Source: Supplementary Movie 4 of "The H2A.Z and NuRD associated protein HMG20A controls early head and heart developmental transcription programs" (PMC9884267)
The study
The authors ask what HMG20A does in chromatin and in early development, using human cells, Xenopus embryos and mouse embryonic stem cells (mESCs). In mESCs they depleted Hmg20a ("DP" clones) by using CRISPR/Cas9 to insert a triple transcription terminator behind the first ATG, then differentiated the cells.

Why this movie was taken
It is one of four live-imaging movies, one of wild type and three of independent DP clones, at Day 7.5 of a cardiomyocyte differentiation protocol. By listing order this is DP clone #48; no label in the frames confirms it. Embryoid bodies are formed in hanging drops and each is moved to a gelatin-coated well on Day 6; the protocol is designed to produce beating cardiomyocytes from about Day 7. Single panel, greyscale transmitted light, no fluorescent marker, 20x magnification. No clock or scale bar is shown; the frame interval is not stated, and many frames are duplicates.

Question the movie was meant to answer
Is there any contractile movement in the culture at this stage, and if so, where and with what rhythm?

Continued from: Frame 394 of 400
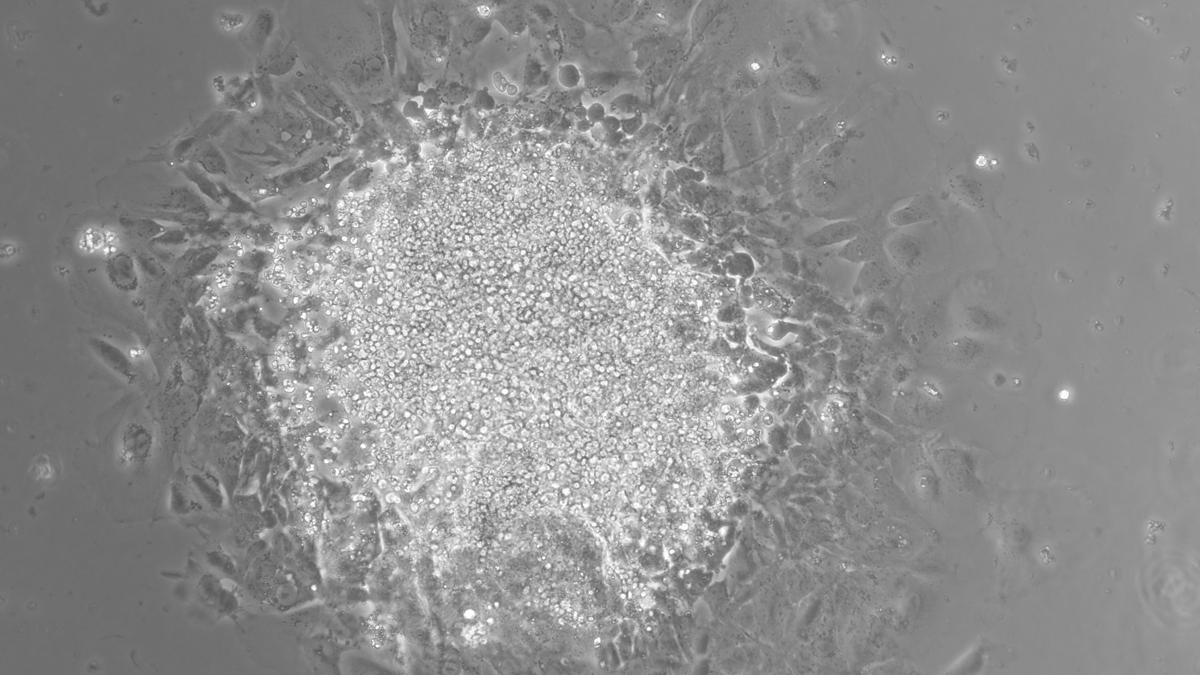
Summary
This embryoid body, from mESCs probably depleted of Hmg20a, is an attached, spreading culture in which no cell group visibly beats. At frame 1 it already has a thick mound of small, packed cells, a rim of rounded and elongated cells, and a flat outgrowth of spread cells. Beating would require some cells to become cardiomyocytes: calcium released with each spontaneous depolarisation would shorten their sarcomeres, and gap junctions would synchronise a patch that tugs its neighbours. Through all of the roughly 60 separate moments recorded, mound, rim and outgrowth shift by only a few hundredths of a cell diameter, smoothly and together, as the whole field drifts. Other changes are slow and one-way. A loose body beyond the outgrowth drifts about one and a half cell diameters, out-of-focus material creeps, a striped band across the rim fades, and from about frame 264 a rounded cell outside the rim flattens on one side, then pushes out a probable bleb. Time therefore passes and at least one cell changes shape, but nothing twitches. The stillness fits failed or delayed cardiac differentiation, but cannot identify the missing step.

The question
No contractile movement is visible, so there is no beating site or rhythm to report. The wild-type movie of the same set (first by listing order) shows what was possible: its two embryoid bodies beat about 8 and 10 times in a recording of similar length, each at its own steady rhythm, with patches of the mound jumping by roughly half a cell diameter. The same measure finds no such jump here, nor in the other two depleted-clone movies. A strong, regular focus in view is therefore very unlikely. If the wild type beats near the 30 per minute reported for the earliest mouse heart contractions, with a comparable rate in day 7 embryoid bodies (PMC5059139), each recording would last about 20 seconds, so a focus that beats less often than this could be missed. So could a very weak or deep twitch, or one beyond the cropped lower edge. The contrast between wild type and three clones supports an effect of Hmg20a loss, but only one field of each is shown.

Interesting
First, smooth, rounded cells cluster along the upper and outer rim, and one just outside it forms a probable bleb late in the movie. They could be endoderm-like cells, since extraembryonic endoderm promotes beating in other embryoid bodies (PMC2958120), or cells that are rounding up through stress, death or division. The bleb is clear, but blebs occur in dying, dividing and migrating cells alike, so my confidence in the identity is low; staining for GATA4, SOX17 and a death marker would test it.

Second, bright-edged, branching gaps separate rim cells on one side of the mound and stay unchanged throughout. They could mark cells loosening from one another as they leave the mound, perhaps through an epithelial-to-mesenchymal transition. In other cells, however, inhibiting HMG20A blunts that transition (PMC8171100), so here it may be incomplete or not involved. E-cadherin and vimentin staining, with imaging over hours, would test it.

Third, a curved fold bounds a distinct region near the mound's lower edge. It could be an epithelial cyst, a separately differentiating domain or a fused second aggregate. Curved boundaries also appear in the beating wild-type embryoid bodies, so a fold of this kind need not depend on Hmg20a loss. Confocal sections stained for laminin, OCT4 and cardiac troponin T would distinguish these readings.

